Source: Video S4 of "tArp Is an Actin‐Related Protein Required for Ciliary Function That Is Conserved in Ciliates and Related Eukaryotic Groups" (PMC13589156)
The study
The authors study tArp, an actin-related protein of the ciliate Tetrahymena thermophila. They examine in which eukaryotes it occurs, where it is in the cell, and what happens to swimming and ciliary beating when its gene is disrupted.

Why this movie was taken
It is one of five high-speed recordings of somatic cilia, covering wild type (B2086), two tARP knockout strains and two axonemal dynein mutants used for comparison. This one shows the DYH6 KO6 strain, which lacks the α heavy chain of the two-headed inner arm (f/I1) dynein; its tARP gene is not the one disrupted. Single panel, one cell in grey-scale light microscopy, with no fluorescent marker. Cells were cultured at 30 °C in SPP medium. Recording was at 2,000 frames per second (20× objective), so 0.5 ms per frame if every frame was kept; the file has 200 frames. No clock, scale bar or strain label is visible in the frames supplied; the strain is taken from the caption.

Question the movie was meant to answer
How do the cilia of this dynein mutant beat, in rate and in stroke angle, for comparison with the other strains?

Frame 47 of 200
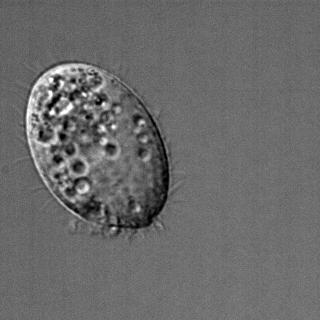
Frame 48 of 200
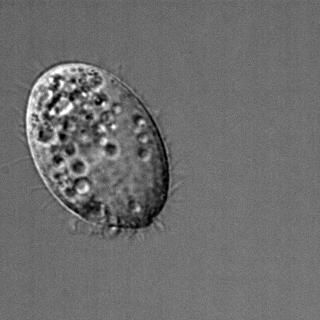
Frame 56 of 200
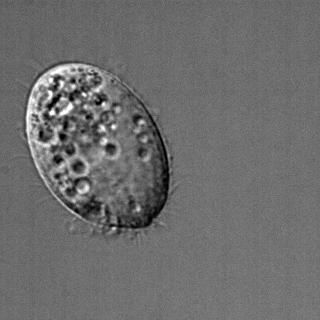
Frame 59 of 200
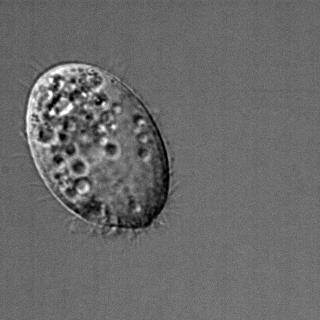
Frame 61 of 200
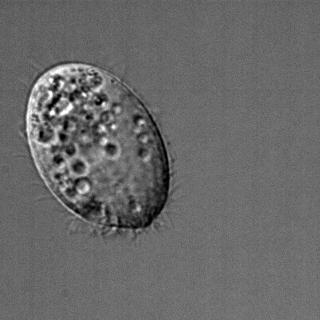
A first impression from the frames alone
The power stroke seems to last at least as long as the recovery, reversing the usual asymmetry. Frames: mid-flank cilia flatten by about frame 40, stay low or end-on until about frame 85, and then sweep rearward until about frame 150. If every frame was kept, that is about 22 ms of recovery and about 30 ms of stroke. Established knowledge: cilia of this kind usually make a fast power stroke and a slower recovery. Inference: losing the f/I1 α chain may slow mainly the power phase, rather than stretching the whole cycle evenly. That would separate it from a plain fall in beat frequency. The traced pair covers a stroke, but its preceding recovery is assigned from location only.

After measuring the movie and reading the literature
Slow cilia, but no reversed stroke timing shown
In the one cell filmed, the cilia beat at less than half the rate of the one wild-type cell; the power stroke lasts about as long as the return, but five wild-type cilia scored the same way average nearly the same split, so a reversal is not shown, and the beat is also too slow to fit the paper's own numbers for this strain.

The decisive test, single cilia traced through three cycles in several cells, cannot be run: the film holds under two cycles of 110-150 frames, with one cell per strain.

A Tetrahymena cilium sweeps back stiffly, standing out from the cell, then returns forward bent close to the surface. In side view the return shows as a dark dot, the cilium seen end-on. The first reader proposed that in this dynein mutant the sweep lasts at least as long as the return, because loss of the f/I1 alpha chain slows mainly the power stroke.

The movements are real. After removing drift and unwrapping the cell edge, dots creep forward and sweeps run rearward on the named flank. The dot before the upright pair is visible from frame 18-20 to about 75, not from 40 to 85. Recovery and sweep are then each about 55-70 frames. Joining dot to pair rests on position.

Near-equal phases are not special to this movie. Five wild-type cilia in one cell, read the same way, spend 0.27-0.63 of the cycle, mean about 0.46, between one visible recovery and the next. On the right flank both movements slow about 1.8-fold, and the recovery/power speed ratio is 0.61 here and 0.60 in wild type. The reversal is therefore not shown.

Some measurements point the other way. The left-flank sweep is slowed 2.3-fold. Visible recovery is 1.8 times longer than wild type, but the rest of the cycle about 2.4-3.9 times. The visible power fraction exceeds wild type in 9 of 12 settings, though the recovery fraction does so in 6 of 6. A power-side excess or pause in this cell stays open; its cause is untested.

The strain is also in question. At 2,000 fps this movie beats at about 13-18 Hz, while Fig. S7A plots DYH6 KO6 near 41 Hz. The movie labelled tARP KO#1 beats at about 39 Hz, where that strain is plotted near 23. The supplement says DYH6 KO6 recovery leaves the surface; here it follows the surface. Videos S2 and S4 may have been exchanged, at a little under even odds; an atypical cell or another frame rate are alternatives. One cell per strain cannot decide.

The paper reports no phase durations. The nearest paper opened describes incomplete power and recovery strokes in DYH6 knockouts. What remains is a conflict between this movie and the paper's own plot, which the authors could check from the original recordings.

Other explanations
1) Selective slowing of the power stroke by loss of the f/I1 alpha chain. For: left-flank speed, larger stretch outside visible recovery, power fraction above WT in 9 of 12 settings. Against: right-flank speed ratio unchanged, recovery fraction above WT in 6 of 6 settings, one cell, and a strain label in doubt. About 0.06. 
2) A power-side lengthening or a pause in this cell from another cause (compression, poor health, hidden start of recovery). Same evidence; not testable without more cells. About 0.3. 
3) Label mismatch: videos S2 and S4 exchanged in the supplement (this bears on cause and can hold together with any timing reading). For: at 2,000 fps S2 (labelled tARP KO#1) repeats every 51-52 frames, about 39 Hz, fitting DYH6 KO6 (median about 41) and not tARP KO#1 (median about 23, range about 12-34); S4 at about 13-18 Hz lies in the tARP KO range. Data S2 says DYH6 KO6 recovery does not move along the surface and tARP KO recovery is not abnormal; S4 shows dots moving along the surface as in WT, S2 more two-way in-plane motion. Against: one cell each; the S2 cell rocks with the beat, which contaminates its kymograph; S2 also shows some flattened cilia; S4 is slower than the tARP KO median; no label on screen. About 0.45. 
4) A different frame rate for S4. Would rescale both phases and leave their ratio alone. WT (about 36 Hz), tARP KO#2 (about 28) and OAD1 (about 20) fit 2,000 fps. About 0.15. 
5) Repeated or spliced frames: no zero or jump differences; the 8-frame ripple fits compression. Rejected.

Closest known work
Nearest, PMC6208767 (passages opened): DYH6 and DYH7 knockouts in Tetrahymena filmed at high speed; both power and recovery strokes incomplete, some cilia immotile or rotating; WT recovery parallel to the surface. Same gene; the passages read give shape, not phase durations. 
PMC12517402 (passages opened): 3D bead tracking on WT Tetrahymena cilia; faster stroke backward, slower stroke forward near the surface, no pause, 21±9 Hz, speed and frequency fall together. Same phase geometry, no mutant. It supports the first reader's premise of a faster power stroke, which my WT reading (mean 0.46, 1 cell) shows only weakly. It cites Soh et al. 2022 for relative phase durations (searched in a check, not found, not read). 
PMC3555703 (abstract only): power/recovery relation in rat ependymal cilia. 
Left as new: no established biology; only an unproven power-side excess in one cell and the mismatch of movie rate with Fig. S7A.

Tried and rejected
Patch autocorrelation for period: works in tARP KO#1 (51-52 frames), tARP KO#2 (about 72), WT (about 55) and OAD1 (about 97), but gives no usable peak in the main movie, whose period exceeds half the film; kymograph repeats used instead. First contour method failed on the background gradient, replaced. Dot tracking finds no usable recoveries on left flanks or in tARP KO#2, so recovery is compared on right flanks only. Sweep-track durations depend on threshold and assumed period, and WT gave only 2 right-flank tracks in a check. OAD1 has the opposite anterior-posterior direction and was not phase-resolved.

